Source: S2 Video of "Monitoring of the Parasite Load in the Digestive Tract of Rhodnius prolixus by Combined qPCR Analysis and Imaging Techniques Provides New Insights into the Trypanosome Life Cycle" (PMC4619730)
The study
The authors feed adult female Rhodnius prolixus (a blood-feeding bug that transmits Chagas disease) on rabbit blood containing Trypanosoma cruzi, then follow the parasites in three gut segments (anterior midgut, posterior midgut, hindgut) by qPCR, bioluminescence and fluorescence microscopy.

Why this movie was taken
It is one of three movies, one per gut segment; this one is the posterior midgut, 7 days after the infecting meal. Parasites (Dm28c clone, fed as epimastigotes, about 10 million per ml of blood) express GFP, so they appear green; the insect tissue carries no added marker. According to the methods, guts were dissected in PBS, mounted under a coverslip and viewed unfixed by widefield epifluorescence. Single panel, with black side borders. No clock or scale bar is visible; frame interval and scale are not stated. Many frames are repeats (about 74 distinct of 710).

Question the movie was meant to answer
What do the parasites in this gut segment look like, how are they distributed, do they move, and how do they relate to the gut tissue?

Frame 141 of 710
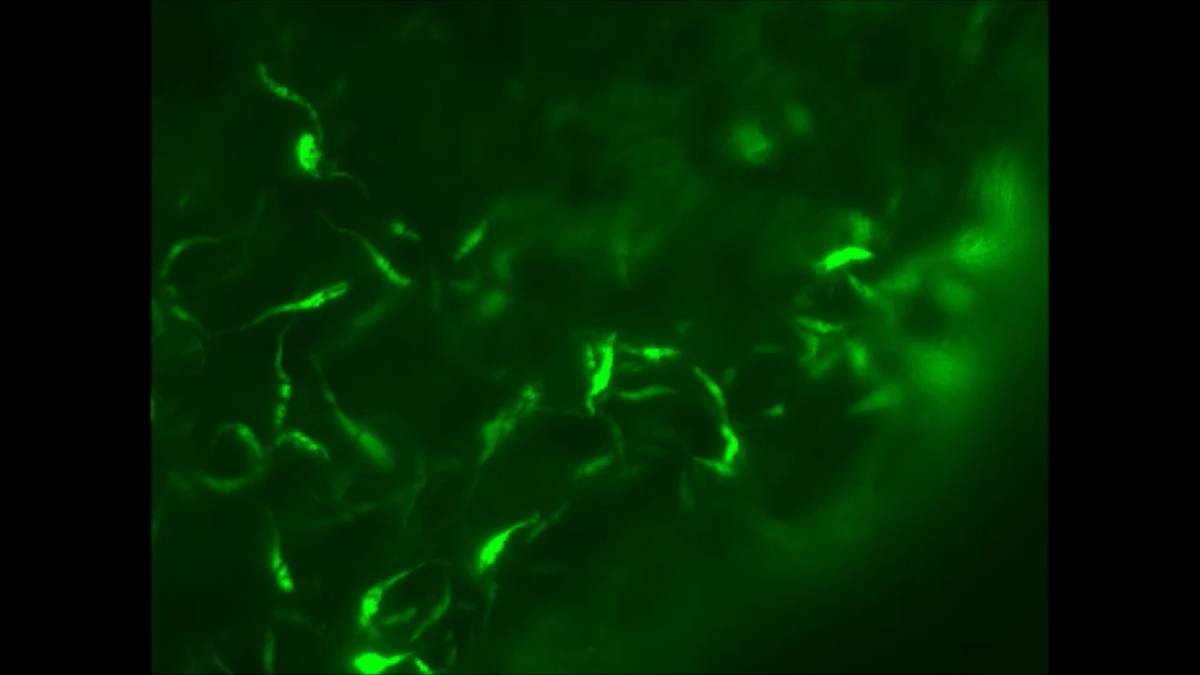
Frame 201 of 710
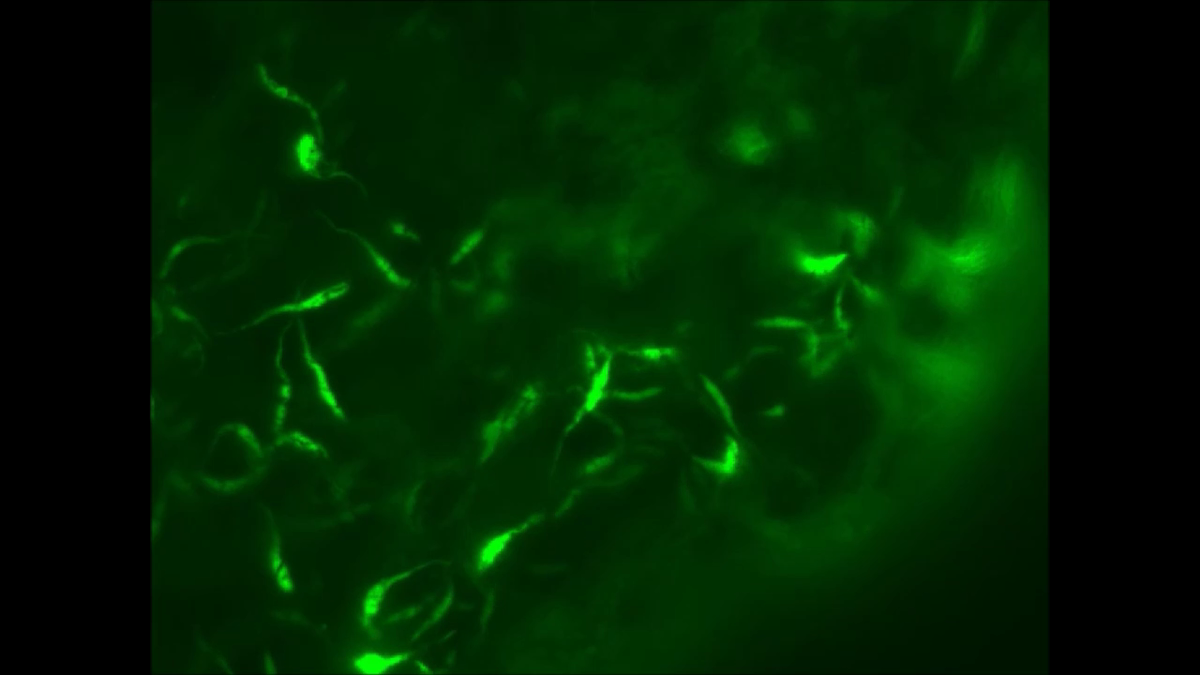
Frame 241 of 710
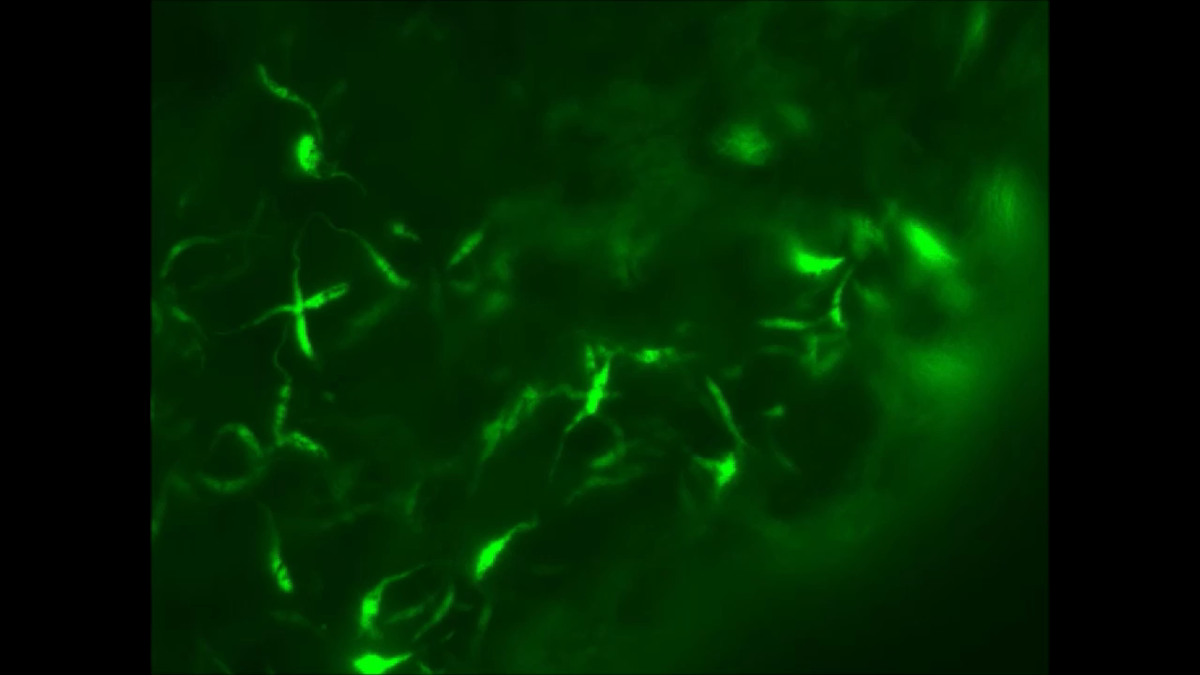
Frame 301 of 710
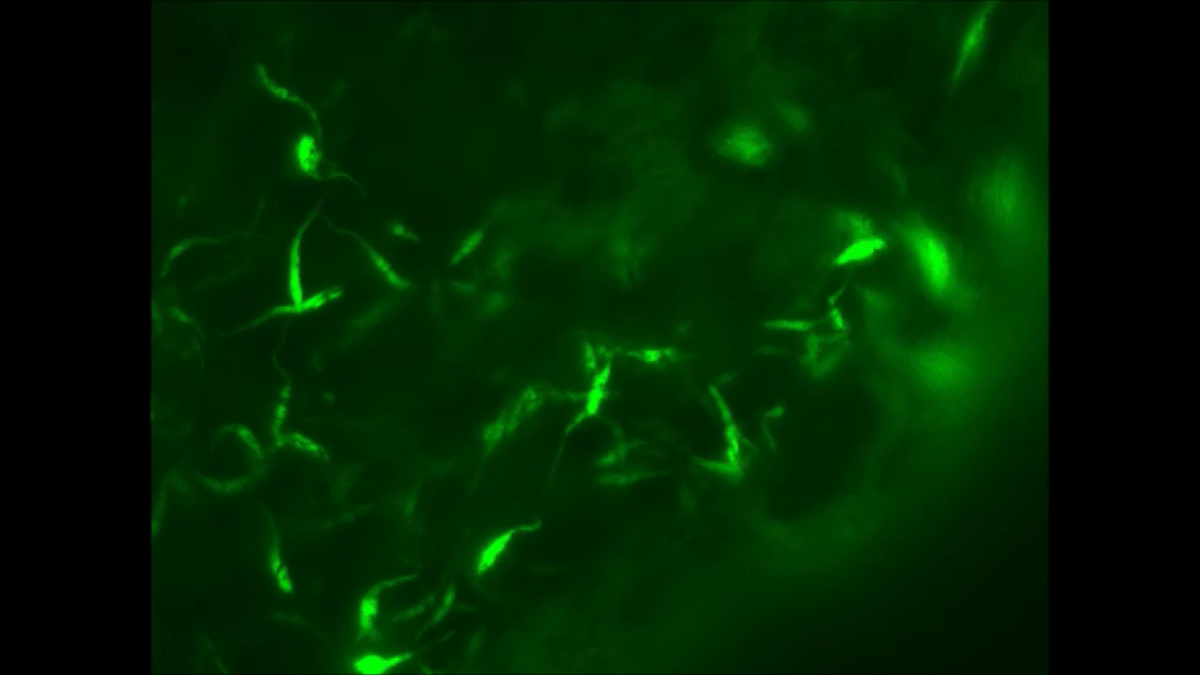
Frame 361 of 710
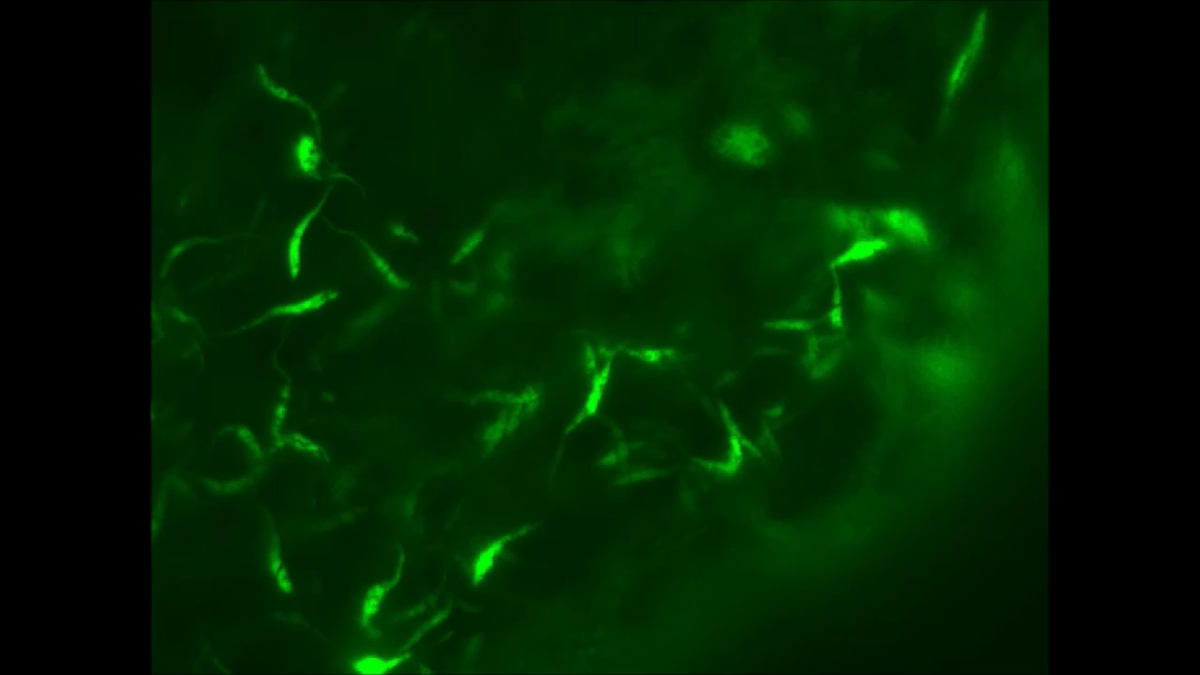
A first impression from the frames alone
The tissue-side glow twice tightens and brightens as an object passing through depth would, so part of it may be hidden motile parasites. Seen: a broad, finely textured patch at 141-201 tightens into a parasite-like spindle by 241-301. From 581 a second textured patch brightens, condenses into the most intense spot of the movie at 621-641, then spreads and regains texture by 661-701. The first event is an internal reference, because textured glow there became a cell-like body. Inference: the second event is probably a bright cell or cluster approaching focus and receding without becoming sharp. This would mean the apparent tissue signal hides parasites that in-focus counts miss. A fold of autofluorescent wall moving in depth remains possible. The brightest parasite fades into this area at 541-601, but the glow gains much more light than that cell loses.

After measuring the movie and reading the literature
Blurred parasites may brighten the gut-edge glow
In a film of fluorescent Chagas parasites in a kissing bug's gut, one of two brightenings in the hazy glow at the tissue edge resolves into a moving parasite, while the second and brighter one never sharpens, so a hidden parasite there is likely but not shown.

Parasites in an intact gut swim in three dimensions, but a widefield microscope sharpens only one thin layer; cells above or below it become haze. Are two brightenings of the tissue-side haze such cells? One of two demonstrably is. For the other the decisive tests (uninfected gut, second colour, z-stack) do not exist, so the answer is inferred.

The first event is a parasite. A patch at frames 131-171 narrows into a spindle by 231-261 and can be followed as a cell. After it has entered, from 211 to 331, its summed light stays at 193-253 thousand units while its width changes.

The second event is real but never sharp. Between 441 and 541 light shifts about 16 µm down the right edge while its sum changes little, as one moving source would do, though two sources trading brightness would look similar. From 561 the glow tightens, brightens about ninefold in fitted amplitude, and by 701 is broad again, its centre moving about 47 px and largely returning. At its tightest it is about 14x9 µm. Its light grows two- to three-fold, so it is not simply a cell crossing focus. The brightest parasite dives toward it but loses at most a third of the gain.

A moving wall fold should carry landmarks and texture along. Landmarks shift by no more than 3 px and do not reverse with the flare, and the fine texture stays fixed while the wide glow moves. Two results cut the other way: the texture vanishes at the tightest stage even where pixels are unsaturated, and a dark gap shifts about 2 px during the flare. Background level and left-side cells are steady, so exposure and stage focus are not responsible.

In one of two other films, the hindgut, a diffuse patch condenses into a compact body while its light doubles. So rising light does not exclude a parasite, and 2 of 3 such events end in a compact body. The anterior midgut film shows none.

My reading, at about 75%, is out-of-focus light from one or more motile parasites near the wall. Their number, their depth and the source of the extra light are untested.

The paper prints this field as Fig 7K without comment on the glow, cites it for aggregates, and says of the anterior midgut that deeper parasites are dim or unseen. Its loads come from qPCR and homogenate counts, so this blind spot does not affect them. Light-sheet work in tsetse already addresses the problem. This is an expected limit of the method, of low interest.

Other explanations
Autofluorescent wall fold moving in depth (about 12%). For: same side as the tissue glow; no spectral control; the dark gap shifts by up to (-1,2) px from frame 601 on and the lower wall by 3 px; texture changes with width as a refocused surface might. Against: these shifts do not reverse with the flare, texture shows no matching displacement, and the glow reaches saturation.
The brightest parasite alone (about 8%). For: its light falls as the flare rises and a bridge of light joins them at 601-631. Against: it supplies only about 145k of about 545k, has no saturated pixel by 581 so clipping does not hide the rest, glow was already there at 501-551, and it does not come back when the flare recedes.
Focus drift, exposure or codec artefact (<3%). Against: background patch 21.8-22.0, left-side cells registered within 1 px, texture disappears and returns.
Lysis releasing GFP (about 2%). Against: the glow retraces its position and re-widens with its former texture.

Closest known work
Nearest: PMC4619730 (source, opened by keyword): states that deeper parasites are dim or unseen, in the anterior midgut. Left as new: only that a bright transient glow in the posterior midgut movie probably has the same cause.
PMC5570225 (opened by keyword): light-sheet imaging of tsetse gut separates autofluorescent tissue from GFP trypanosomes and localises single cells in 3D. Same problem, other species; in the passages read, no live flaring glow.
PMC6202419 (opened by keyword): defocused epifluorescence used to measure depth of bacteria in a swarm. Same optical principle, calibrated rings, no insect tissue.
PMC3828161 and PMC3521651 (search abstracts only): epimastigote attachment to Rhodnius midgut, not depth or glow.

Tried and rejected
Light conservation as proof of defocus: holds for event 1 only after entry (211-331) and fails for event 2 and for the S3 event, which nevertheless becomes a compact body. Flare as sharpening of the old lower blob: rejected. Brightest parasite as whole source: rejected on light budget. Texture as a fixed multiplicative screen: fails at the tight stage, also on unsaturated pixels. Event 1 texture stays within a few px (-3,1 px for 141-171) while its envelope moves about 10 px, so fixed texture alone does not separate parasite light from lit wall. One intended control (left swimmer, 221-281) was uninformative because static structure filled the window (0,0). The 441-541 light transfer could be a cross-fade of two sources. A check returned nothing and was rerun as a check.

